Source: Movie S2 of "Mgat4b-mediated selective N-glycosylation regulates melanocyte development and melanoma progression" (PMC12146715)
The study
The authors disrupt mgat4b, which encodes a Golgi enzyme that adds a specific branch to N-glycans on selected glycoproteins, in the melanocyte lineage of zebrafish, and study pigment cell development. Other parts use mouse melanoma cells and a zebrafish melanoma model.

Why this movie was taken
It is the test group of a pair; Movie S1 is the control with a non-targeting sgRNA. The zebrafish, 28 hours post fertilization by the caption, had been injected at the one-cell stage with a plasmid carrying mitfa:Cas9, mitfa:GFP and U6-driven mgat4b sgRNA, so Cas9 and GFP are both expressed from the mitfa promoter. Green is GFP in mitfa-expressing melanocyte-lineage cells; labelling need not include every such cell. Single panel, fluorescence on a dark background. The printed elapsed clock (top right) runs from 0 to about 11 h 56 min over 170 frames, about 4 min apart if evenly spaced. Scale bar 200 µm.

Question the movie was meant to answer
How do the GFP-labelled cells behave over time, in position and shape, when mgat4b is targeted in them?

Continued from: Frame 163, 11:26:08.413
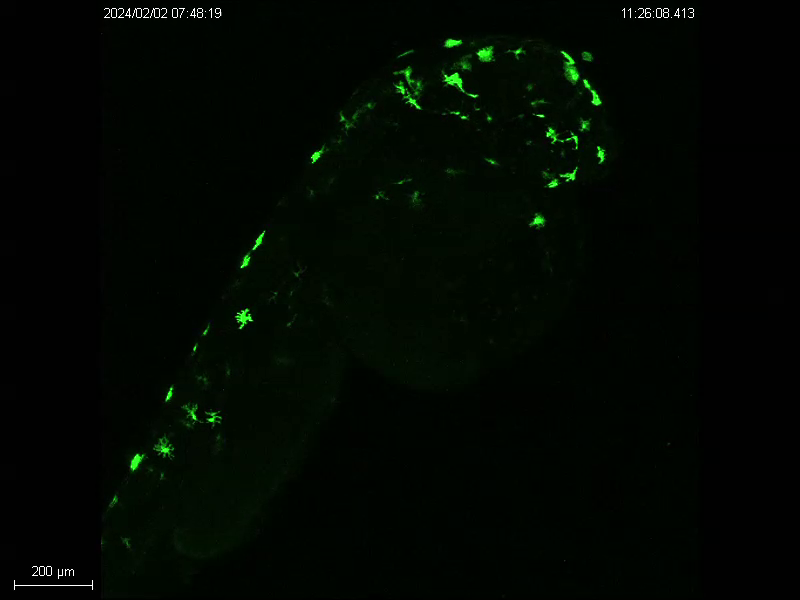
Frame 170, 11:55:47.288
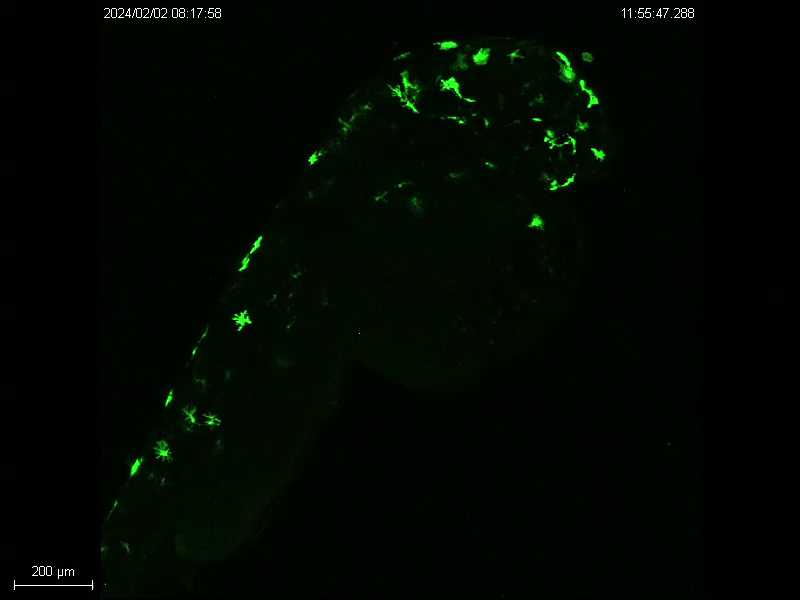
The targeted melanoblasts finish the movie still active but largely settled, changing arms and contacts while their bodies mostly follow the embryo's small drift. The flank star goes from many short arms to fewer, thicker ones, probably because some protrusions are retracted while others gain support from adhesion. At the front of the head, the cell that had just narrowed shortens and branches again, so its polarity remains reversible.

The ventral branched cell and its neighbour now form one curved streak, and the two anterior dorsal trunk cells appear to touch; both look like contacts, though overlap in depth remains possible. Further back, a faint link returns between the two thin dorsal pieces. They had been parted for well over an hour by a gap with no visible GFP, so two cells re-establishing contact fits at least as well as one cell with a thinned middle.

Across nearly 12 hours, these cells keep remodelling, but only a few in the head and two in the rear trunk clearly crawl. That is compatible with Mgat4b supporting productive migration, perhaps through receptors or adhesion, but also with normal settling; deciding needs the control, and confirmed editing.

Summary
Melanoblasts arise from neural crest, switch on mitfa and migrate by extending, anchoring and retracting processes before settling. In this embryo Cas9 and GFP both follow mitfa, so GFP marks cells likely, but not proven, to have lost mgat4b. At 0:00 they were already scattered over the head and along the trunk. In the first two hours, arms turned over while most bodies barely moved. The flank cell sent out a long process by 1:03 and withdrew it by 1:58 without stepping.

From about 2 to 6 h, a few head cells crawled 20-30 µm relative to neighbours. In the rear trunk, one cell left the dorsal margin and moved about 60 µm ventrally between 1:03 and 4:43, then stopped on meeting a branched cell that was itself moving ventrally. A cell behind the head rounded up near 2:40 and was two bodies by 3:40, which spread apart by 6:04, suggesting division. Later, head cells switched between spindle and star shapes and made apparent contacts. Most trunk bodies followed axis growth or straightening, and by 11:55 several flank cells were radial stars, while dorsal-edge cells stayed elongated.

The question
This movie answers it partly. It describes the targeted cells' behaviour but cannot show that losing mgat4b causes it. In position, most cells made little net progress: from 0:00 to 11:55 the flank star and dorsal chain kept their order and mostly moved with the body. Exceptions were two rear trunk cells, which gained about 60 µm from the dorsal margin, and some head cells at 3:31 and 4:43. In shape, cells remained dynamic. The flank cell went from a few-armed cross (0:00) to a many-armed star (8:40, 11:55), and head cells alternated between elongated and branched.

The one control embryo (Movie S1) has more labelled area. Its cells show similar net travel once local drift is removed, typically a few µm per hour in both embryos, and its dorsal row also stays put while one cell moves about 50 µm onto the flank. Overall cell elongation overlaps, though the control head forms longer continuous streaks. A large migration difference is therefore not evident here, but one embryo each, with unequal labelling, cannot exclude a real one. Deciding needs more embryos and confirmed editing.

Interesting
1. Flank cells come to hold many short, radial arms (3:31 to 11:55). Polarity may be giving way to spreading, either as differentiation or from altered adhesion. Moderately sure of the change, though brighter GFP could reveal more arms; unsure of the cause, because some control flank cells are also branched. Test: membrane and F-actin reporters in stage-matched controls, with rescue by guide-resistant mgat4b.

2. One rear trunk cell crawls at up to about 25 µm per hour, then stops when it touches a neighbour (4:43) and stays in contact to near the end. Contact may arrest it, or it may have reached its site. It could also be a pigment precursor other than a melanoblast, since migrating progenitors near this stage can co-express mitfa and iridophore-lineage genes (PMC7806166). Sure of the movement, unsure of the cause. Test: drift-corrected 3D tracking with lineage markers, and ablation of the neighbour before contact.

3. One cell probably divides between about 2:35 and 3:40, and both bodies regrow arms by 6:04. Targeted cells may therefore still proliferate. Moderately sure, because overlapping cells could separate similarly. Test: a nuclear histone reporter, then genotyping of sorted GFP-positive cells.

